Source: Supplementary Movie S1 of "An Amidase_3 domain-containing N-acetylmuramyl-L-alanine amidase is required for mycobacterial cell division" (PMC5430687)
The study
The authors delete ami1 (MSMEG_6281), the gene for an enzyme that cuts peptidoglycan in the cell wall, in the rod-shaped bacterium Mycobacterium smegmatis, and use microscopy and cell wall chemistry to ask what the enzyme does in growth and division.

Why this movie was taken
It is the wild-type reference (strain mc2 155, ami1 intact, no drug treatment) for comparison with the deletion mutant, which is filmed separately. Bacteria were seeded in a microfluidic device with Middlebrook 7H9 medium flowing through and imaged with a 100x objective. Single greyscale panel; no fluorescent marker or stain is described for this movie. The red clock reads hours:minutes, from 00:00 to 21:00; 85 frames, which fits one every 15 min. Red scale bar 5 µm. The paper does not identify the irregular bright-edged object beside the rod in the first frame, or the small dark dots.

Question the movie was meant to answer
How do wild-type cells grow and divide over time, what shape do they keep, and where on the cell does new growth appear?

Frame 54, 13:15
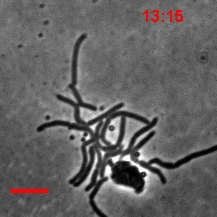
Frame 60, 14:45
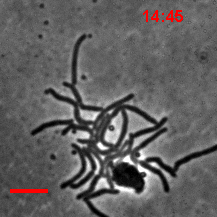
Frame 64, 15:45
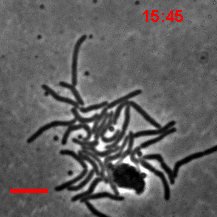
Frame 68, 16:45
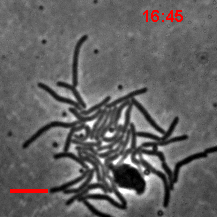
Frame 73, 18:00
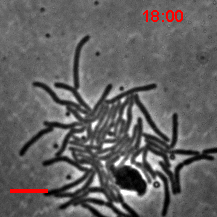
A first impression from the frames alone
Single-cell growth pause of nearly five hours, followed by regrowth at both poles. Seen: this cell adds no measurable length from about 13:15 to 18:00 while sisters and neighbours gain roughly 1 µm per hour per free tip. Its outer tip then advances, and both ends grow by 21:00. It keeps its outline and does not visibly divide again, so it was not dead and did not lyse. Established: mycobacteria vary in growth and can enter slow or non-growing states. Inference: this could be a spontaneous reversible arrest without drug in flowing medium. The cell holds the oldest traceable pole on its side, so ageing of pole material is possible. It was one of the freest cells, so crowding is an unlikely cause. Two poles that are micrometres apart stopping together suggests a cell-wide rather than a pole-local cause.

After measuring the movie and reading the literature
One mycobacterium stops growing for hours, then restarts
In an untreated wild-type colony, one newborn bacterium (one of three tips tracked) whose old tip had been growing for 13 hours almost stopped lengthening for about four hours while two neighbours kept growing, then slowly restarted without visibly dividing.

What cannot be settled comes first: this is one cell, with no reporter, so the cause of its pause is untested.

Mycobacteria lengthen only at their ends. After division the inherited old pole keeps growing fast, while the new pole lags before it takes off. In this drug-free wild-type colony, the topmost cell carries one of the two poles of the founder rod. That pole advanced in every hour from the start until 13:00.

At 13:00, roughly 1.25-1.75 hours after birth, seen as a kink at the septum, the old pole stopped. It went from 0.98 µm/h to no measurable advance within about one frame. Of three free tips tracked over these frames, this one stopped and two kept moving, at 0.74 and 0.84 µm/h, which argues against a field-wide fault. The cell stayed in focus and kept its shape. Particles sat at its tip only after the stop, although one lay near it an hour earlier.

The reader's five-hour complete pause needs adjusting. The cell slides as the colony pushes it, which hides slow regrowth. Against the bend in its own body, the old pole is practically still (0.03 µm/h) until about 16:45, creeps at 0.17 µm/h until 18:00, then runs at 0.72 µm/h. About 3.75 hours of near-arrest are followed by a slow recovery, averaging 0.60 µm/h over the last hours. No division is seen in about 9 hours after birth.

The reader argued that two poles stopping together imply a cell-wide cause. That does not follow. The lower end is a new pole: it was not seen to grow fast before, crept at 0.03-0.09 µm/h, and was still slow (0.12 µm/h) when the old pole had recovered. The known new-pole lag predicts this. Yet both ends speed up modestly at the same time, which favours a cell-wide state. The two readings remain about equally likely. Ageing cannot be tested with one cell.

A neighbouring cell also slowed for a while after its own division (0.23 µm/h), so milder slow-downs may be ordinary. No comparable stop was found in 2 other wild-type movies, checked coarsely. The paper's figure from this movie ends at 08:45, and the passages read mention no pause. Searches found drug- or host-linked non-growing mycobacteria and the new-pole lag, but no spontaneous old-pole stop and restart; the search was limited. A DivIVA (Wag31) reporter with an ATP reporter in many lineages would separate a pole fault from a cell-wide one.

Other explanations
1. Tracking, drift or focus artefact. Against: body-anchored tracking still shows it, neighbours move in the same frames, no break in frame statistics at 53 or 73. <0.03.
2. Out-of-plane growth hiding length. Against: no large jump in length at restart, shape kept, cell in focus. For: a 3 px lab-frame step between frames 73 and 74, which becomes 1.3 px when body-anchored. About 0.05.
3. Tip blocked or stuck. A particle touches or lies beside the tip in frames 56-60, 64 and 66, and one lies near it at frame 49. Against: the stop starts at frame 53, and the tip is in open space; a check reports that an old pole pushed against other cells kept its rate. Surface adhesion is not excluded. About 0.08.
4. Field-wide change of medium, temperature or light. Against: neighbours grew at 0.74-0.84 µm/h. About 0.05. Light damage to one cell is untested.
5. Ordinary new-pole lag. Explains the lower end, not the old pole.
6. Ageing of the oldest pole. Untested: n = 1, and the other founder pole leaves the field at about 12:30. Restart argues against permanent decline.
7. Hidden internal division. No clear septum-like band, but a septum can be invisible in phase contrast.
8. Ordinary cell-to-cell variation after birth. For: the left cell also slowed just after its own division (0.23 µm/h in frames 73-77, 0.51 in 73-85), so milder slow-downs occur in this colony.

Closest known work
Nearest opened: PMC6978421 (passages read), Hannebelle 2020: M. smegmatis pole growth is biphasic, with a lag at the new pole. Same: a lower end slow for hours. Left as new: an old pole that stops for hours and restarts; not described in the passages read.
PMC8433163 (passages read): microfluidic M. smegmatis, seeking non-growing and resuming cells around drug treatment. Differs: drug; no spontaneous pause in the passages read.
PMC5042079 (passages read): non-growing M. tuberculosis subpopulation in macrophages by reporter dilution. Differs: no tip tracking in flowing medium.
PMC11963536 (abstract only): links ageing by damage partitioning to transient dormancy and persistence. Organism and details not checked.
PMC9678360 (abstract only): LamA and asymmetric polar growth; no pause mentioned.

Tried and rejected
The first lab-frame measure gave a flat 5 h pause; replaced by a body-anchored fit, because the cell slides and hides slow regrowth. Drift from the blurred dark spot was not usable: it stays within 0.15 px and looks fixed to the optics, and the debris is pushed by the colony. The 50%-threshold reading of the lower end was unreliable where the sister touches, so the bright septal gap was used; widening of that gap could add to the apparent lower-end growth. Topmost-pixel tracking was corrupted by particles around frames 56-60. The first S6 segmentation returned nothing and was redone. A length script failed and was replaced. A second suspected pause, in the left cell after frame 71, was only a partial slow-down.

